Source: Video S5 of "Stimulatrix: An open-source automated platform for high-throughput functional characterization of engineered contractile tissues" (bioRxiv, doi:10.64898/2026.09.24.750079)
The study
The authors build a system that cultures, electrically stimulates and films human engineered cardiac or skeletal muscle tissues inside an incubator. Each tissue is held between a rigid and a flexible silicone (PDMS) pillar. Displacement of the flexible pillar is converted to force.

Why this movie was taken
It is an example of the deep-learning software (StimTrace) outlining the pillar, used alongside manual outlining and optical-flow point tracking of recordings. It is a single-panel colour view from below by a digital microscope, with no fluorescent marker. The yellow ellipse is the outline of the pillar fitted by the software and the yellow dot is its centre; both are drawn on afterwards and are not part of the sample. The file has 227 frames. Frame interval, scale, tissue type (cardiac or skeletal), and whether the tissue was being stimulated are not stated for this movie.

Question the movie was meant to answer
Does the pillar change position during the recording, in what direction and with what time pattern, and how closely does the drawn ellipse match it in each frame?

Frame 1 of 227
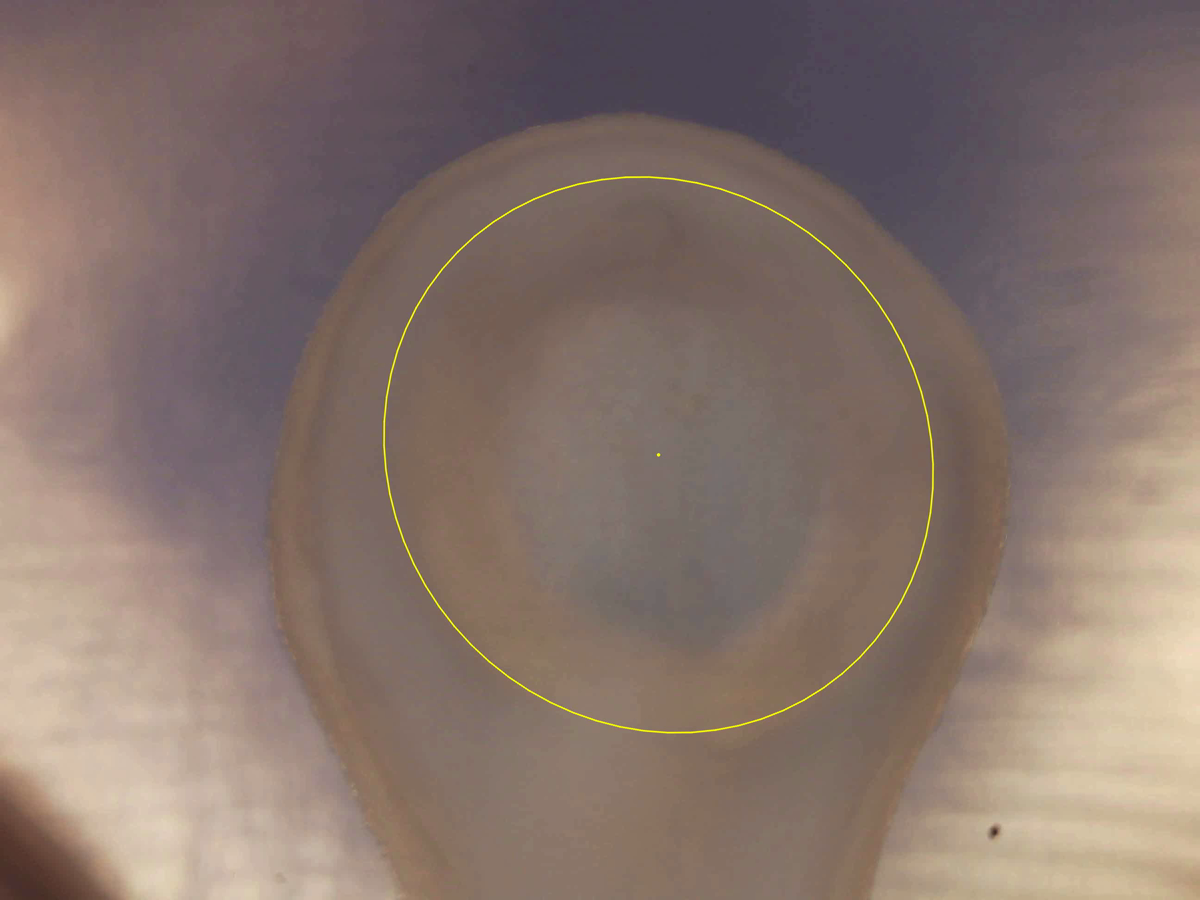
An engineered human muscle tissue has wrapped itself around a silicone pillar, its rounded end enclosing the post and its flanks converging into a band that leaves the field, presumably toward the second pillar. In tissues of this kind, cells embedded in a gel compact it and pull it taut between the posts, which align the muscle cells along the axis joining them. When calcium rises inside those cells, myosin pulls on actin and the sarcomeres shorten. The whole band then draws the flexible pillar toward the rigid one, and the pillar's elastic recoil re-stretches the tissue as it relaxes. Pillar stiffness converts that displacement into force, so the pillar reports what the cells' motors do together.

The smooth, continuous margin and tapering neck show a compacted, intact tissue with no visible tear. The cells and sarcomeres cannot be resolved, and whether the tissue is cardiac or skeletal cannot be told. One frame cannot separate rest from contraction, so this position is only a provisional reference. The fitted ellipse sits inside the tissue margin but well outside the paler central zone, perhaps the pillar shaft. The pillar edge is blurred through the tissue, so the fit is plausible but hard to verify here. A twitch should carry the pillar along the band's axis.

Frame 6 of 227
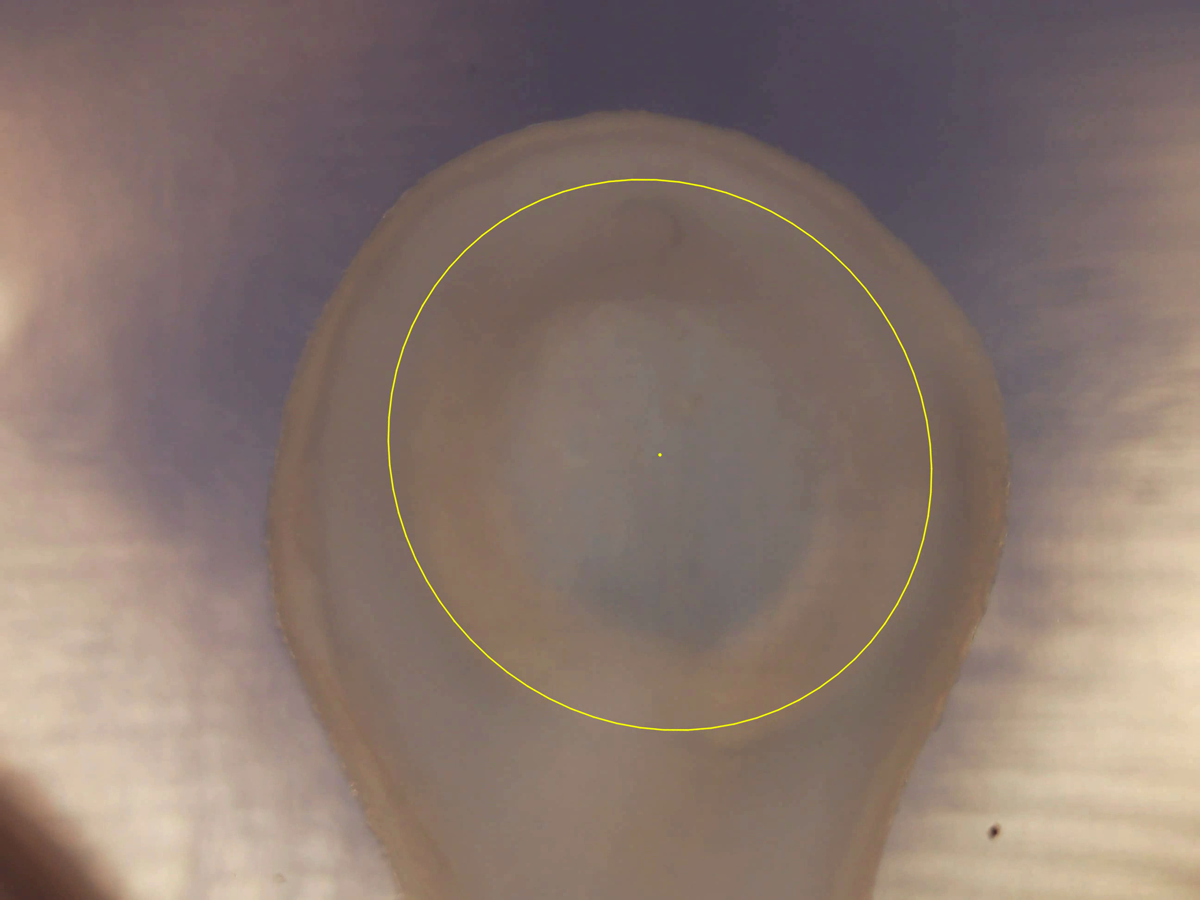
The tissue makes no contraction over these frames; if it moves at all, it is settling. The cap eases away from the band by about 0.5% of the ellipse's width between frames 1 and 4 and then holds, while the paler zone shifts less and the converging flanks barely move. That direction is opposite to a shortening stroke. It would suit the last tail of a relaxation that began before the recording, with few cross-bridges still attached, but so small a movement could also be viscous creep of gel and silicone. From then on the muscle is mechanically quiet, with its resting tension balanced by the bent pillar's elastic recoil. A steadily held contraction would look the same, so frame 1 remains a provisional reference.

The fitted ellipse changes slightly in width and placement from frame to frame, while its centre returns almost to where it began. A silicone post should not change diameter this way, and the tissue does not move with these changes. They are therefore probably fitting noise from the blurred pillar edge. This jitter sets a floor: a real twitch should displace pillar and tissue together, along the band's axis, by more than this.

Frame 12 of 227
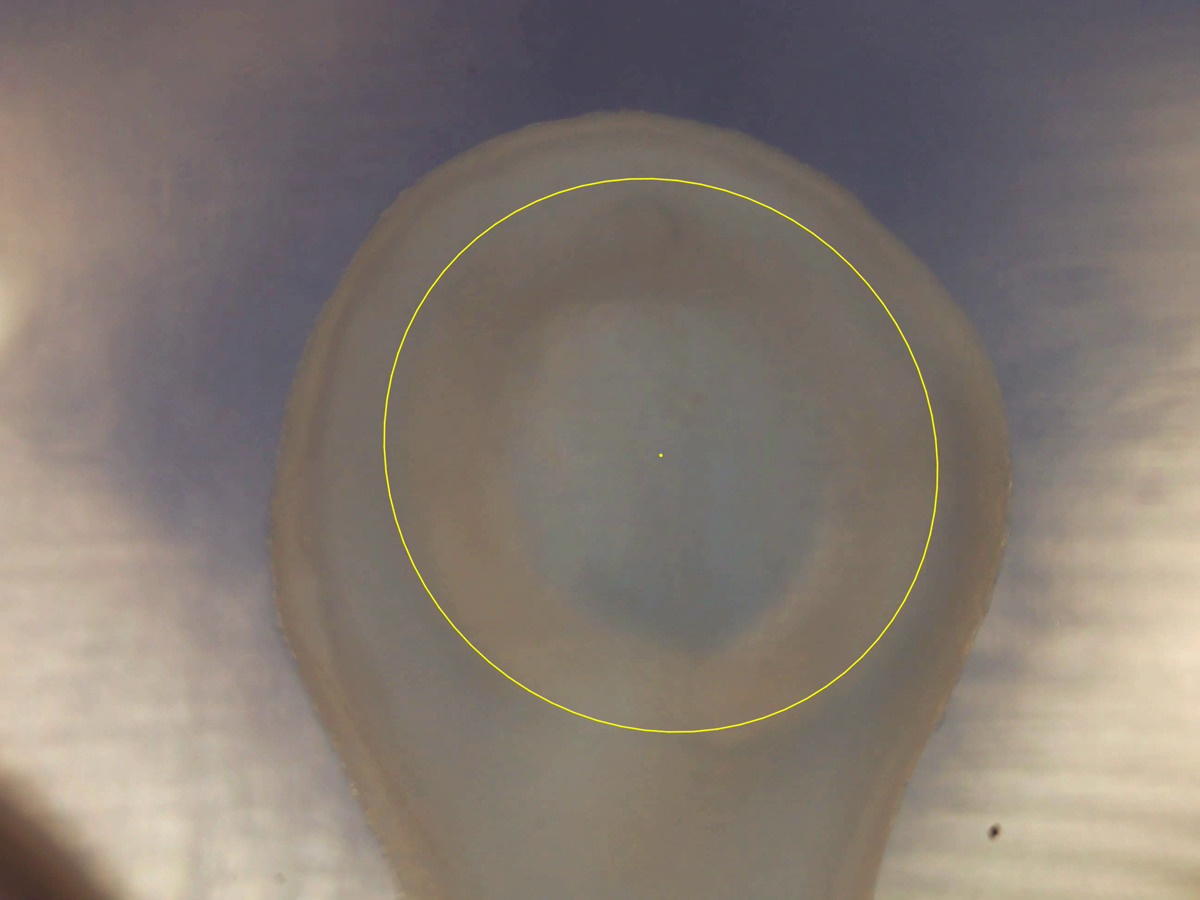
The muscle still makes no resolvable stroke, so the pillar stays in mechanical balance between the tissue's resting pull and its own elastic recoil. The tissue's cap, its tapering flanks and the lower edge of the paler central zone keep their positions to within the variation between neighbouring frames, with no pull toward the band followed by re-lengthening. Quiet muscle between contractions is still the likeliest explanation. A steady contraction remains possible, and a weak twitch could be hidden below the fitting noise. Without the frame interval, this pause cannot be turned into a beating or stimulation rate.

The fitted ellipse again widens and narrows by about two percent while its centre wanders only slightly and returns, which supports the earlier reading of edge-fitting jitter. The centre is therefore a steadier readout of the pillar than the outline's width. The cooler tint at the end also affects the background, so it is a camera or encoding change, not a tissue response.

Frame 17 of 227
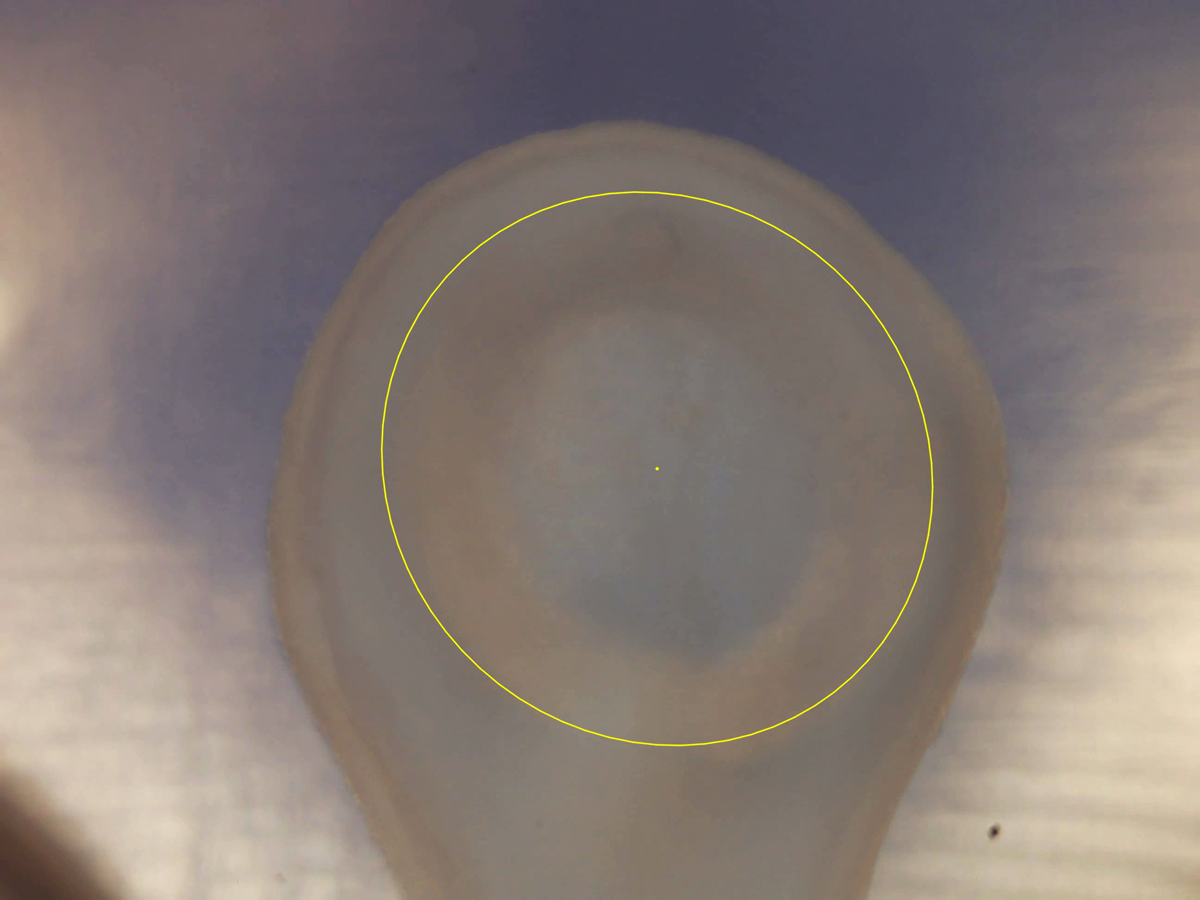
The muscle begins a contraction at the end of this interval, the first clear stroke of the recording. Pillar and tissue hold still through frame 15. In frame 16 the cap edges toward the band by about 0.4% of the ellipse's width and the paler zone by up to 1%, a small foot that the fitted centre shows only weakly, and in frame 17 everything moves together. The cap's outer margin, the lower edge of the paler zone and the fitted centre all advance along the axis, while a speck in the background stays put, so this is not camera movement. Underneath, calcium has probably risen in many cells nearly together, and their shortening sarcomeres now pull harder than the bent pillar's recoil. Nothing here tells whether a stimulus or spontaneous activity triggered it.

By frame 17 the centre has moved roughly 2–2.5% of the ellipse's width, well above its earlier wander, while that width barely changes. The fit is therefore following real displacement. The quiet position before this now serves as the resting reference, making a sustained maximal contraction there unlikely. The peak cannot yet be judged.

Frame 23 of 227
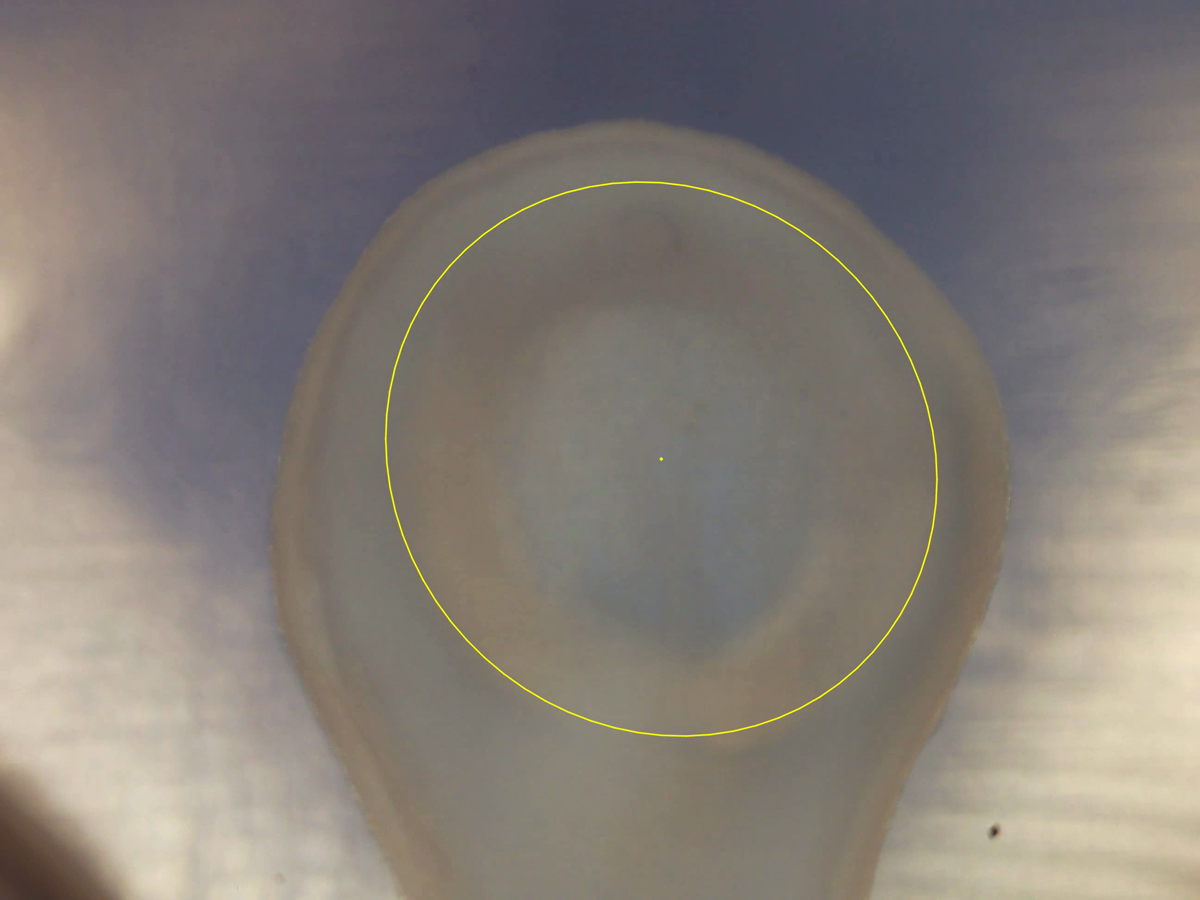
The muscle completes its shortening stroke and then relaxes, so this is a twitch rather than a held contraction. Pillar and tissue keep moving toward the band and turn around in frames 19–20 at about 7% of the ellipse's width from rest, then move back along the same axis through frame 23. With a brief peak and no plateau, calcium is probably being pumped back into the sarcoplasmic reticulum within a few frames; cross-bridges then detach faster than they form, and the bent pillar's recoil re-stretches the tissue. Either cardiac or skeletal muscle could twitch this way.

By frame 23 the fitted centre is within 1% of rest, but the cap lies only about where it was in frame 17. The cap trails the centre by 1–1.5% throughout the return, while the lower edge of the paler zone stays close to the centre or slightly nearer rest. The end nearer the band therefore appears to re-lengthen first, either because tissue gives around the post or because the camera reads its rows one after another. The ellipse also shortens by about 3% along the axis in frames 20–21, beyond the roughly 1% it varied at rest, so pillar tilt or the same graded timing probably contributes. The centre still tracks the stroke well.

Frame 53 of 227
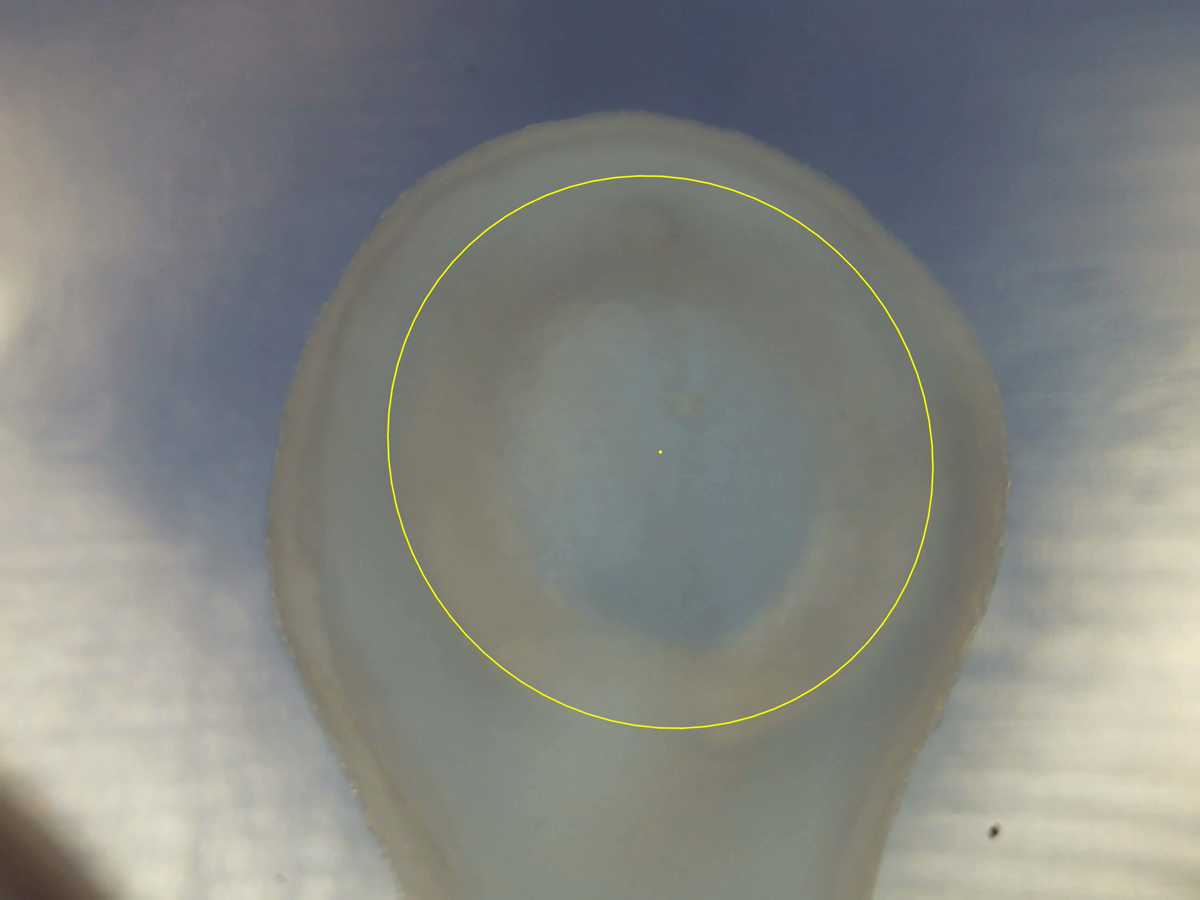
The tissue finishes the earlier relaxation, rests, and then twitches again with nearly the same strength. By frame 31 both cap and fitted centre have moved a little farther from the band than at frame 23, so relaxation was indeed unfinished there. The muscle holds still through frame 37, starts to pull by frame 39, and by frames 42–43 has drawn the pillar about 6.5–7% of the ellipse's width toward the band. It is about half re-lengthened by frame 45, and within jitter of rest by frames 50–53.

Quick shortening followed by slightly slower recoil fits abrupt calcium release, then gradual calcium removal and cross-bridge detachment. Full return to baseline suggests little residual activation and a steady resting tension. Strokes about 23 frames apart hint at a rhythm, but two twitches cannot establish one or separate pacing from spontaneous beating.

Cap and centre travel almost equally far, so the fit tracks the displacement well.

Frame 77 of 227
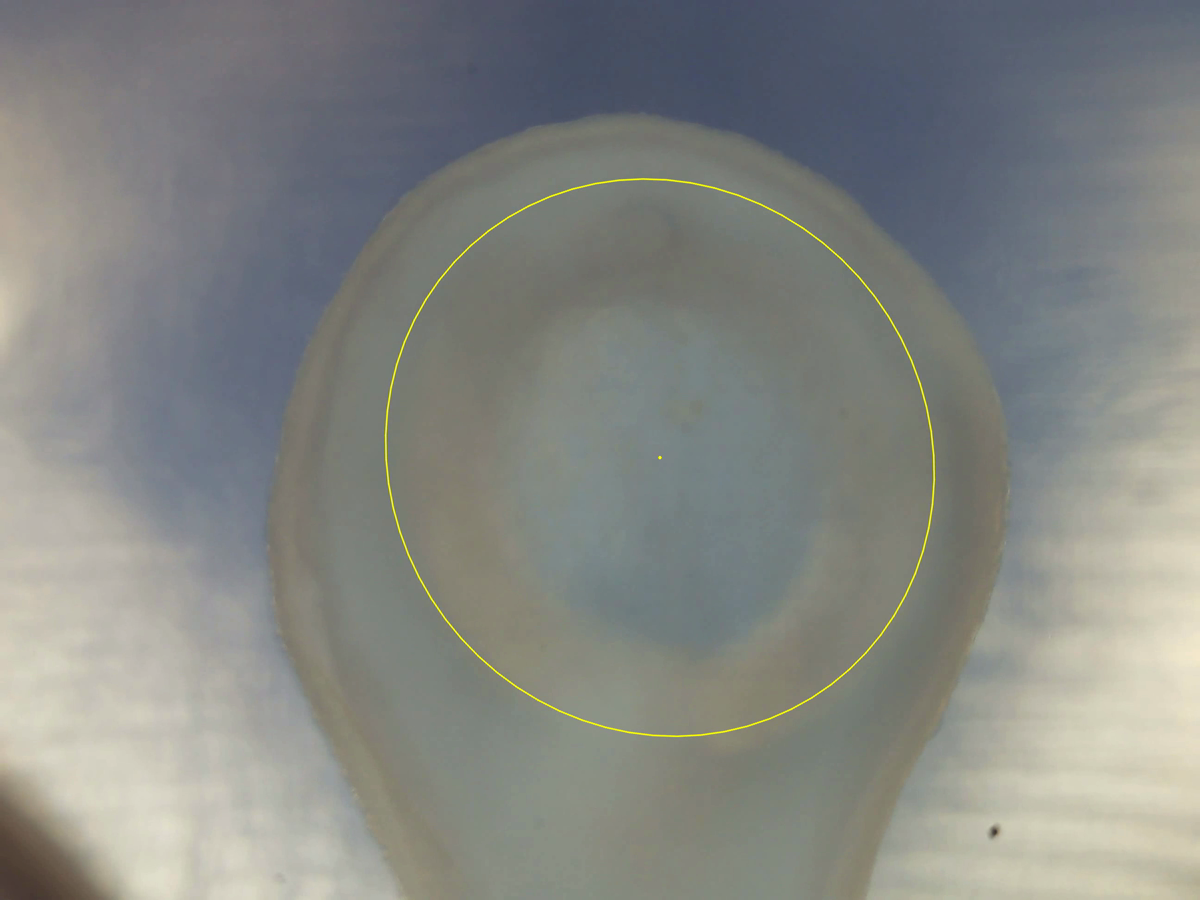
The muscle stays relaxed for most of this interval and skips the twitch that a 23-frame rhythm would have placed near frames 62–66. Cap, paler zone and fitted centre remain at rest through frame 74, the cap within about 0.2% of the ellipse's width. The earlier twitches each lasted about ten frames and moved the cap about 7%, so even one of a tenth of that strength should have shown. This weakens the earlier hint of a fixed rhythm: the tissue may be beating irregularly on its own, or following a stimulus that was paused or missed. The frames cannot separate these.

At frame 77 the paler zone and fitted centre sit about 1% of the ellipse's width closer to the band than at frame 53, the cap moving less, while a background speck stays fixed. Calcium may be rising again and starting cross-bridge pull, so this is probably the foot of a third twitch. The shift is only slightly above the fit's wander, and slow drift in resting tension remains possible.

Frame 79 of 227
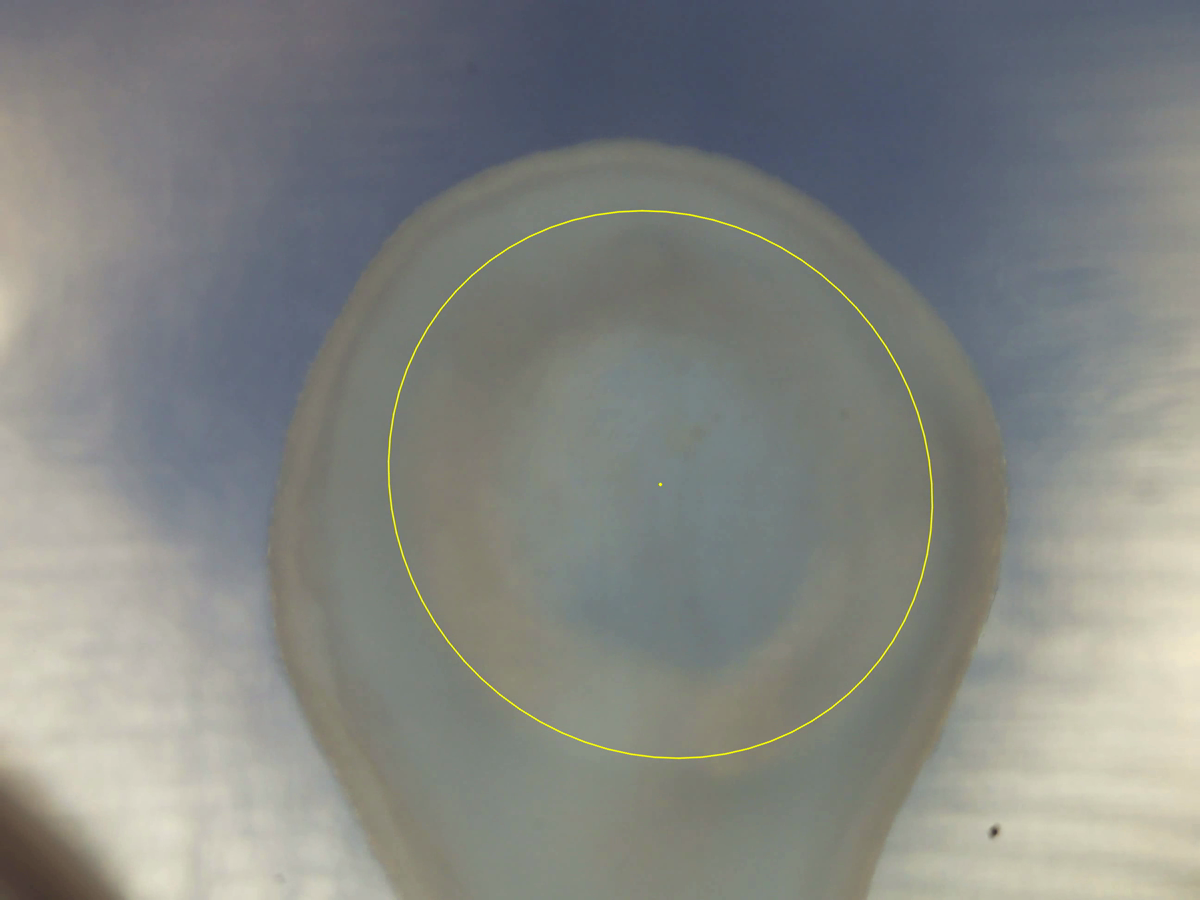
The muscle fires a third twitch, which supports reading the small shift at frame 77 as the foot of a contraction rather than slow drift. The tissue pulls the pillar toward the band by about 2% of the ellipse's width in frame 78 and about 3% more in frame 79. That puts it roughly 5.5% from rest, a little short of the earlier peaks. The stroke still accelerates, so calcium activation is probably still recruiting cross-bridges faster than the pillar's recoil can oppose them. No turnaround is visible, so the peak is not yet known.

The onset comes about 38 frames after the second twitch's, against 23 between the first two, so the spacing is uneven. The longer rest has not obviously weakened the response.

Cap and fitted centre travel almost equally, while background specks stay fixed. The ellipse again shortens by nearly 2% along the axis between frames 77 and 79. That repeats the direction seen during the first twitch, which favours pillar tilt, distortion or row-by-row timing over pure jitter.

